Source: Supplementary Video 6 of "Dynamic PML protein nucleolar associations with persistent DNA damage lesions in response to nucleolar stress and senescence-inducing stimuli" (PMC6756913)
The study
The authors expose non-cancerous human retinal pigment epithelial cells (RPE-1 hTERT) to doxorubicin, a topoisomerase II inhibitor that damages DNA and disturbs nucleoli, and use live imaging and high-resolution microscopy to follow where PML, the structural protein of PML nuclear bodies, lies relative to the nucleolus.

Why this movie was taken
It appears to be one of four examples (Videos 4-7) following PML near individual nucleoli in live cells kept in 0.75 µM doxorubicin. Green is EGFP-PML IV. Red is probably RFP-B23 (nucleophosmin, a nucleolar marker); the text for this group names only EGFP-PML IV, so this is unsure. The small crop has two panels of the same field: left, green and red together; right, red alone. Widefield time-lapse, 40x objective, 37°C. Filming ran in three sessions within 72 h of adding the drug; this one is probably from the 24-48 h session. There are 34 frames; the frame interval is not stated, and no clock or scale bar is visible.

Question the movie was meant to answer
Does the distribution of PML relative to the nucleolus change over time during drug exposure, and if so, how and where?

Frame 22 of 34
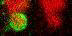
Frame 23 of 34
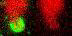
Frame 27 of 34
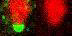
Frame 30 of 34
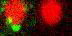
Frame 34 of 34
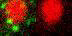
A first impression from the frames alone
The PML shapes follow a wetting series: engulfing shell, cup, flat-faced cap, rounded body. Frames: PML contact with nucleolar material falls in order, from wrapping the lobe (20), to a cup (23), to a dome with a flat contact face (27), to a near-round body apparently past a marker-poor gap (34). Known: nucleoli and PML bodies behave as condensates, and contacting condensates take engulfed, partly wetted or separate shapes according to their interfacial tensions. Inference: PML's affinity for the nucleolar surface may fall gradually, for example through altered SUMO-dependent binding or a changed nucleolar surface. This could drive the sequence without any cutting or pulling. PML shells can be gel-like, so liquid wetting is only a candidate.

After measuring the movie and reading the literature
PML shell opens, becomes a cap, then shrinks
As a droplet of nucleolar material rejoins its nucleolus, the PML protein shell around it opens into a cup, contracts to a flat-faced cap and loses most of its PML; the authors already show this, and two cells do not settle whether PML's hold on the nucleolus weakens or the PML body simply shrinks.

After doxorubicin is removed, cells carry PML nucleolus-derived structures: a PML shell round a droplet of nucleolar material. The first reader saw such a shell become a cup, a flat-faced cap and a small round body, and proposed a wetting series driven by falling affinity.

The tests that would decide the mechanism (3-D contact angles, FRAP, SUMO or SIM perturbation) cannot be run on these files. What follows is shape and intensity in two cells, in projection.

The shapes are real. The shell is closed through frame 20, opens at 21-22, is a cup at 23 and a flat-faced cap by 27. The final sphere and its gap are near the resolution limit.

From frame 20 to 24 lobe area halves while summed lobe PML stays within 9% and density nearly doubles; by frame 34 the lobe has lost 81%. A whole-crop measure rises 17% over frames 20-24 and then falls 54%, so the sums are approximate.

A second cell (file s010, matching Fig 5E) also opens on one side and forms a flat-faced cap, while its B23 total stays largely unchanged. One-sided opening and contraction to a denser cap thus occur in 2 of 2 disassembling structures, and do not require the droplet to join a nucleolus.

Several measurements limit this. Contraction before loss is clean in only 1 of 2 cells: in s010 PML is already down 27-33% when area has halved. Cap proportions plateau at frames 27-30 and, in s010, at 67-85, as expected for shrinkage at constant contact geometry. Yet in s010 they change before and after that, the B23 area covered by PML falls gradually over about eleven frames, and both bodies round up late. Those results fit the first reader's series. Because PML is lost at the same time, contact would fall anyway, and the s010 cap stays attached to the end. I therefore favour opening, contraction and shrinkage (0.6) over progressive loss of affinity (0.25), without excluding it. Gel retraction and liquid dewetting cannot be separated.

The source paper shows this movie in Fig 5D as 'Fusion with nucleolus', 2.8 h after drug washout rather than during exposure, and describes reduction to a residual PML body. Its Discussion considers an altered nucleolar surface for genesis of these structures. I read only the legend of Supplementary Figure 7, not its image. Nucleolar wetting by another condensate has been modelled and tested in Drosophila.

Verdict: a confirmed sequence already displayed by the authors. What remains is a small lead: 'fusion' and 'stripping' may share one PML opening step, based on one cell each.

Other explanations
1. Progressive fall in PML-nucleolus affinity (first reader). For: ordered shapes in 2 of 2 cells; gradual fall in B23 coverage in s010; height/width falling over frames 23-27; late rounding in 2 of 2. Against: 81% and about 79% loss of PML from the body, which reduces contact by itself; attachment to the end in s010; plateaus in cap shape. About 0.25 as main cause.
2. Emptying: the shell collapses because B23 drains away. For: lobe red and area fall together at frames 22-24 in the main cell. Against: s010 opens with B23 total largely kept (13.9k at 54, 13.8k at 64, 11.6k at 97, a late 17% fall). About 0.25 as a contributor in the main cell.
3. Gel shell that ruptures and retracts. Fits the fast one-sided opening and densification in both cells; cannot be told from liquid dewetting here.
4. Pulling by nuclear actin/myosin, left open by the paper. Untested.
5. Overfilling: summed shell PML rises before opening (13.2k to 28.9k in s010; only 27.3k to 32.1k in the main cell), but display scaling or rising background (median 26 to 61 in s010) could produce this. Lead only.
6. Imaging artefact (focus, rotation, bleaching, saturation). Under 0.05 for the main sequence; about 0.4 that the final rounding and gap are resolution effects.

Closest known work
Nearest: PMC6756913 (source, opened). Same event, same movie, shown as fusion with reduction to a residual PML body; Fig 5E shows the second cell. What is left as new is only the measurements of summed PML, density and cap proportions in two cells.
PMC11466457 (eLife 2024; opened, passages read): summarises PML bowls, funnels, balloons and PML-NDS and reports that exon 8b and the SIM of PML recognise the nucleolar cap, under p14ARF-p53 and CK2 control. Same structures and a candidate affinity control; disassembly shapes and wetting not treated in the passages read.
PMC12717012 (Nat Cell Biol 2025; opened, passages read): three-phase wetting, engulfed to separate, for heterochromatin and nucleoli in Drosophila, altered through a dual-affinity protein. Same physical idea, different condensate.
PMC12232295 (abstract only): interfacial protein changes coacervate architecture in vitro.

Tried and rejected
Withdrawn after re-checking: 'contraction, then loss' as a shared order (clean in 1 of 2 cells); 'cap proportions change little' as a shared feature (in s010 they run 0.86-0.64-0.86); and 'one fast step, not graded' (coverage in s010 and height/width at frames 23-27 change over several frames). Rejected: general bleaching as the cause of the shape change, since the lobe is densest after opening. Rejected: fusion of B23 with a nucleolus as a requirement. Unusable: sector values after about frame 24. Unreliable: automatic segmentation at frames 30-33. Not attempted: absolute contact angles. Not opened: the Supplementary Figure 7 image.

